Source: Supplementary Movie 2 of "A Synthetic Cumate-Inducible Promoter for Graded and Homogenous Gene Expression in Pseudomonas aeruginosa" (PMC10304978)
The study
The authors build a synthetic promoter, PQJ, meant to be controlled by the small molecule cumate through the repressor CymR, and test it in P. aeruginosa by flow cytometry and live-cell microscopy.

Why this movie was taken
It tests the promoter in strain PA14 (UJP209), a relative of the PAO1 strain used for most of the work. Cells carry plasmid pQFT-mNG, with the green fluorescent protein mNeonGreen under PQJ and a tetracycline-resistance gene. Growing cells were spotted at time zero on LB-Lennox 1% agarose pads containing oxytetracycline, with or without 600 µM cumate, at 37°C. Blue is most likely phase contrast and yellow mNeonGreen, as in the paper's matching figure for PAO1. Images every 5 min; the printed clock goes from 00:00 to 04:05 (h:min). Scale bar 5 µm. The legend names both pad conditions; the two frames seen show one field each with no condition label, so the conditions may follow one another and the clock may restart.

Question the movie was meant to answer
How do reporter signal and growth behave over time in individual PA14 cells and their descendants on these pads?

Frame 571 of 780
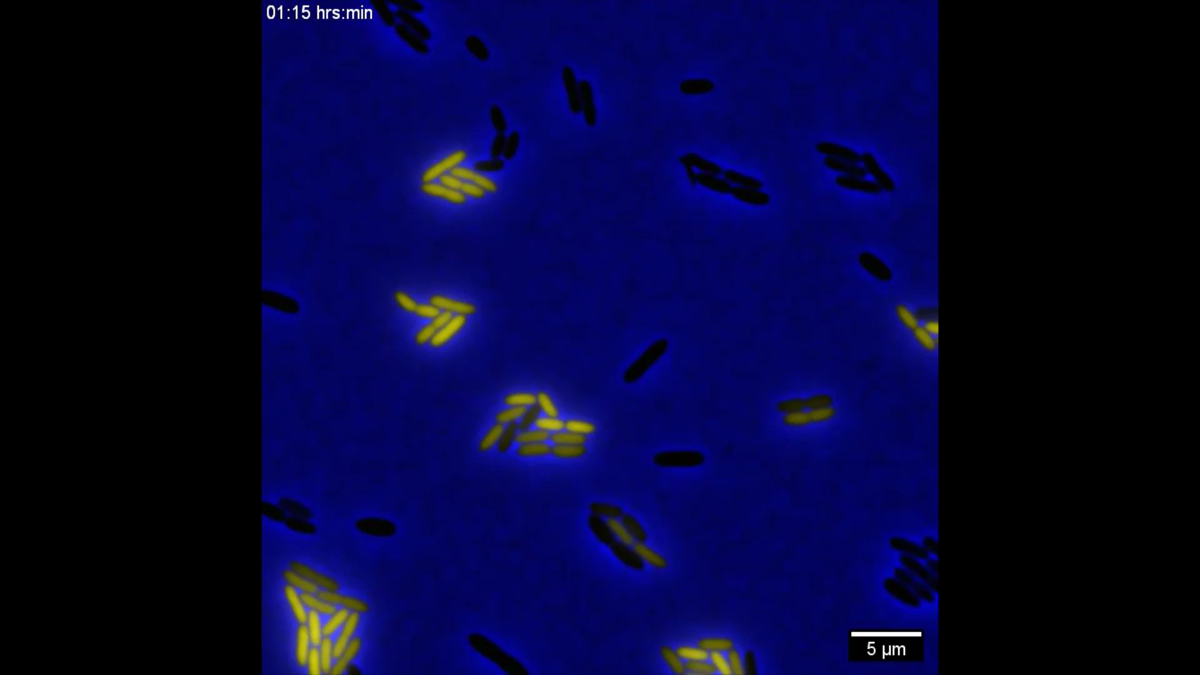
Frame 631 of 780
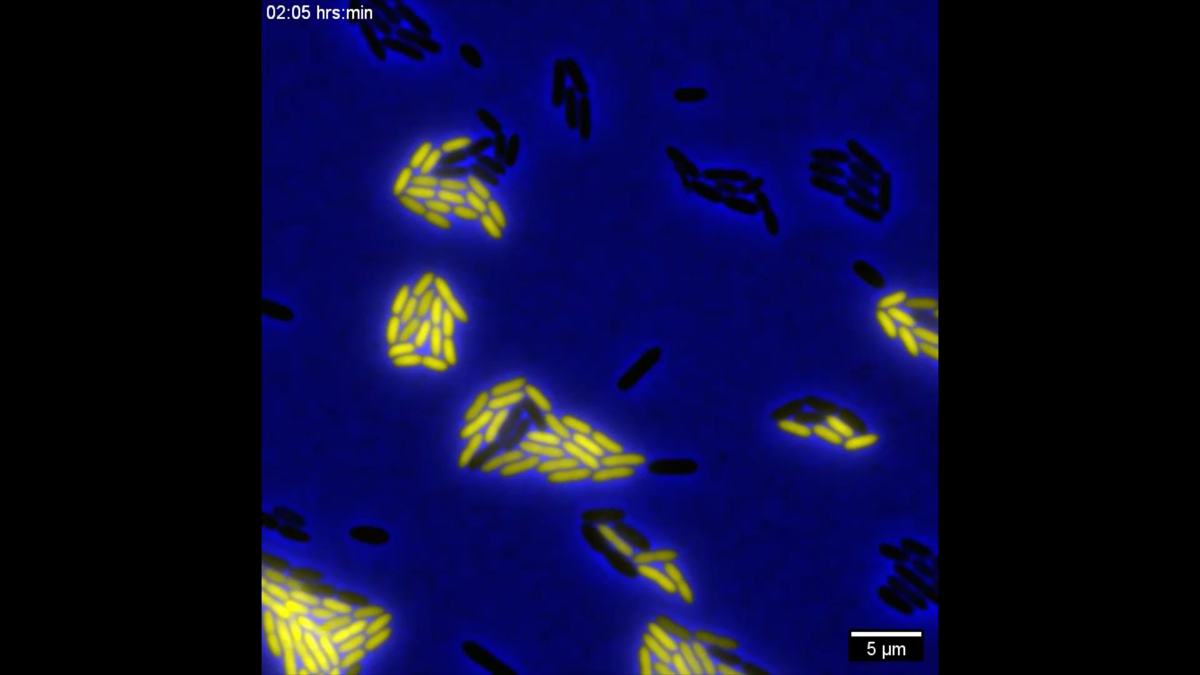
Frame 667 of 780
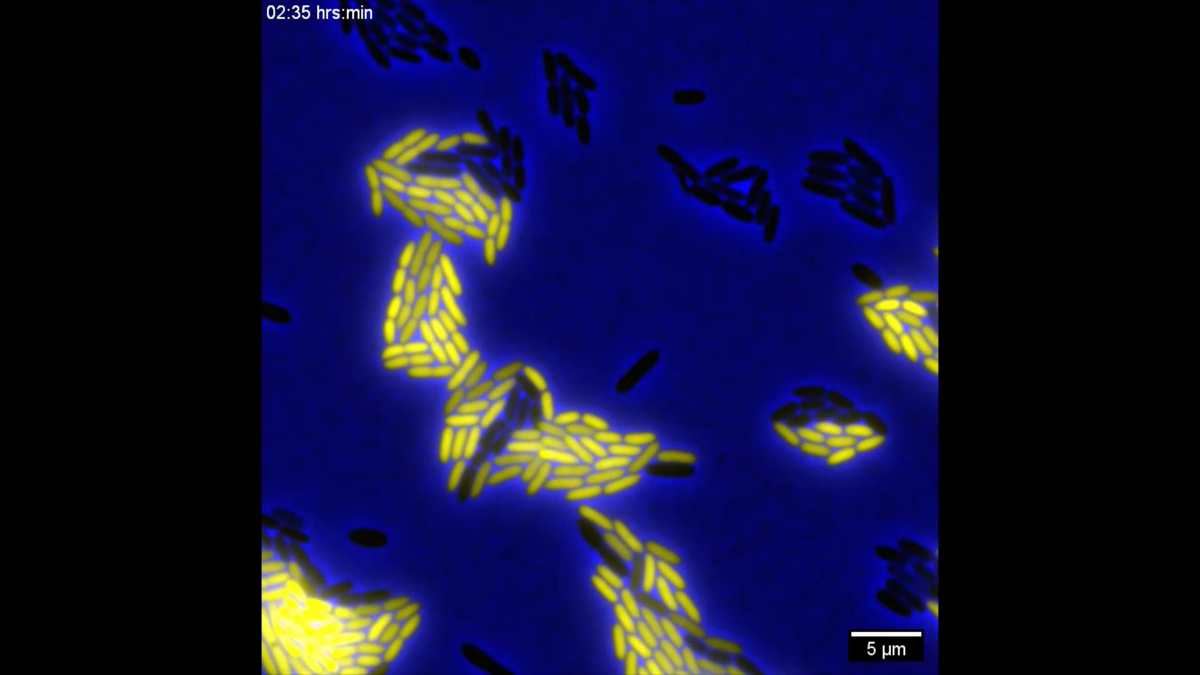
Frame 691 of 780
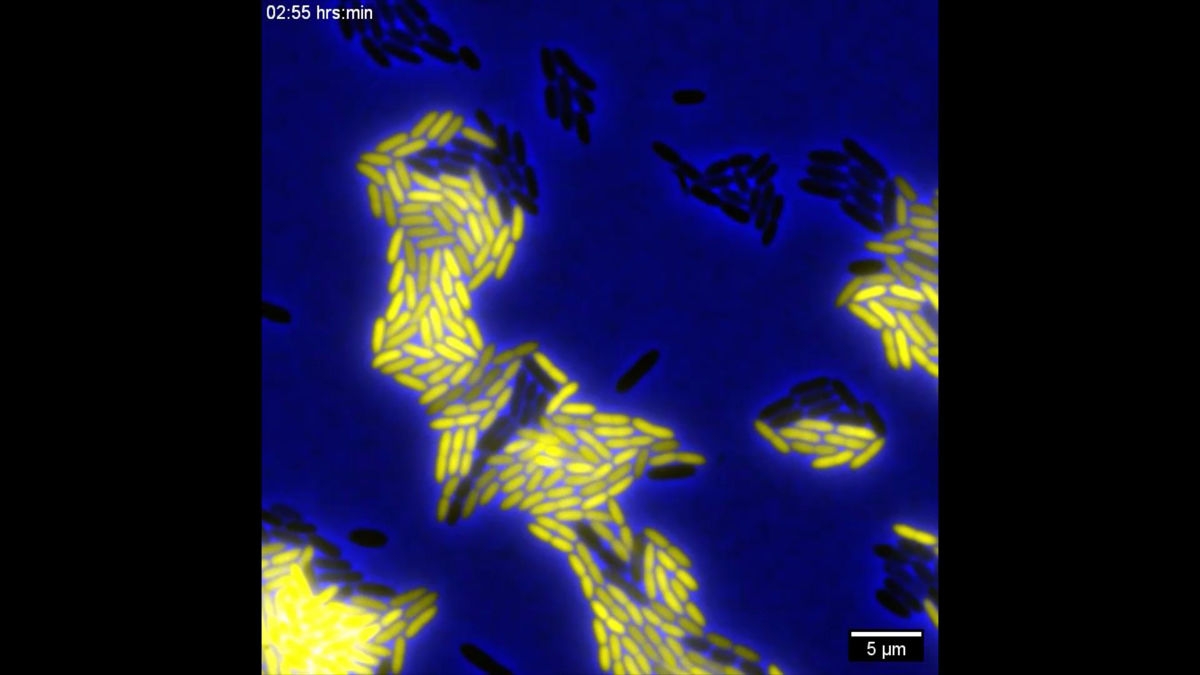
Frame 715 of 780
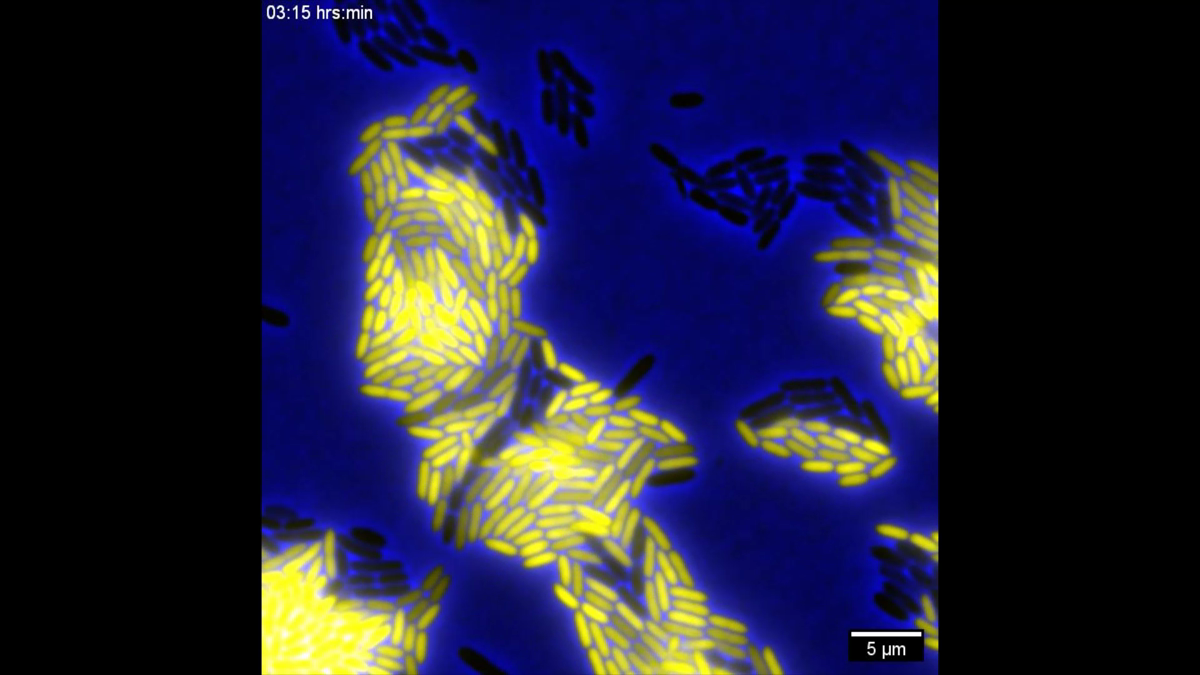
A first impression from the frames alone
Expressing PA14 families repeatedly split into bright and lastingly dim branches within one or two divisions. Seen: the right-hand family holds two nearly alike cells at 00:50, then becomes a bright side and a dim side. In the central colony, cells of the left founder's side stay dim from about 00:45 and multiply as a dim wedge while their neighbours brighten. At least two of roughly six expressing families do this. Sisters share cumate, so inducer supply is an unlikely cause. Inference: unequal plasmid partitioning or outright loss at division. Several events in a few families within about two generations would mean an unusually unstable or very unevenly shared plasmid under selection. The dim cells fell more slowly than pure dilution would predict, which allows low copy number rather than zero.

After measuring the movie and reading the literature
Sister bacteria abruptly stop making a plasmid reporter
In one field of P. aeruginosa PA14 under tetracycline-type selection, at least three of about thirteen glowing founder cells gave rise to a bright branch and a dim branch, and in the two dim branches that could be measured the glow was only diluted by growth, as expected if that sister received no plasmid.

What cannot be tested comes first: plasmid DNA is not visible in this movie, so loss is inferred from the reporter and from growth.

In PA14 on cumate and oxytetracycline, three of about thirteen expressing founders produce a side that keeps brightening and a side that does not; a fourth probably does so later. In the mid-right family the sisters match until 50 min, then part, and each branch breeds true. The first reader saw two cases; the observation holds.

The idea of faulty plasmid inheritance is well supported, but the hint of a low remaining copy number is not. Dim cells seem to fade slowly only because bright neighbours spill light on them. After removing that glow, mid-right intensity falls nearly in inverse proportion to branch area, and net synthesis is about 0.4-0.5% of the sister's. The same correction applied to never-fluorescent cells beside a bright family returns zero within two grey levels, and 27 threshold settings give between -0.4 and +0.9%. In the lower-middle family, subtracting a touching dark founder also leaves a roughly constant total. The central wedge could not be measured.

Some results pull the other way. The mid-right total still rises until 90 min, keeps a small positive slope, then drops at 150 min. Carry-over of messenger and maturing fluorophore may explain the early rise, but that is inference. Late values carry perhaps a third uncertainty.

The mid-right dim branch doubles as fast as its sister from 75 to 110 min (34 v 36 min), then slows (49 v 34 min); the lower-middle one is slower sooner. Exhaustion of inherited resistance protein is the natural reading; crowding is not excluded. The PAO1 movie with the same plasmid has no dim branches, nor does Fig. S3.

The paper already reports this. It describes frequent plasmid loss in PA14, blames the RK2 replicon, and says non-fluorescent cells stop growing. Fig. S4a arrows mark cells that lost the plasmid and manage a few divisions, with the same bright and dim branches visible. A constitutive red marker on the plasmid, close to the first reader's proposed check, shows a red-negative population. Elsewhere, live plasmid loss in E. coli, growth after resistance-gene deletion and host-dependent RK2 mini-replicon retention are known.

What is left as new is a dilution measurement in two lineages. It sharpens the authors' explanation and does not change it. Low interest.

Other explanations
1. Low but nonzero copy number (first reader's suggestion): about 4%. Its evidence, fading slower than dilution, vanishes after glow correction. If dim cells made 5% of the sister's output, the mid-right branch total would have gained about 14k, more than doubling; it gained about 1k (arithmetic). A residual of up to about 0.9% is not excluded.
2. Plasmid retained but PQJ silenced, or reporter mutated: about 3%. Would not alone slow growth on oxytetracycline nor make a constitutive red reporter bimodal. Not excluded by this movie alone.
3. Unequal partition of reporter protein or cumate: below 1%. Sisters start equal.
4. Focus, bleaching or display artefact as cause of the split: below 1%. Sharp neighbours in the same image differ by lineage. Glow does explain the false plateau.
5. Crowding as cause of slowed dim growth: not excluded; the lower-middle dim cells are hemmed in and the mid-right ones are pressed by bright sisters.
Founder differences (central top founder already brighter at 15 min) are a separate matter.

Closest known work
PMC10304978 (source, opened): nearest; same strain, plasmid, phenomenon and conclusion. Left as new: only the measured dilution in two lineages.
PMC10899753 (opened): live time-lapse of mini-F loss in E. coli daughters; same kind of event, different plasmid and purpose (toxin-antitoxin killing).
PMC9090333 (opened): E. coli resistance gene deleted under chloramphenicol; tagged protein decays by dilution over 4-5 generations (its drug-free control), and under drug some lineages keep growing; induced deletion, not segregation.
PMC4820964 (opened): RK2 mini-replicons, 1.5-6.5 copies per chromosome in E. coli, retention varies by host including P. aeruginosa; population level.
PMC3902917 (abstract only): random partition of high-copy plasmids.

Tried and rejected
Automatic watershed merged touching mid-right cells after 60 min; replaced by branch masks with glow correction. Raw dim intensity rejected as a decay measure. The same automatic correction on the whole lower-middle family gave -1.9 to +4.7 because it pooled the dark founders with the dim sister; replaced by the sister-minus-founder difference. Central wedge not fitted (glow on all sides). Lower-left late branch: re-viewed, still by eye. Right-edge dim cell has off-field ancestry, not counted. Dark cells beside the top-left bright family descend from a dark founder: not a split; used as the null. Whole-field PA14 CV (0.8-1.0) mixes loss with dark founders; not used. A non-growing no-cumate cell (339-340 px for 90 min) is compatible with loss but not evidence, as no reporter is on. No loss rate per division claimed.

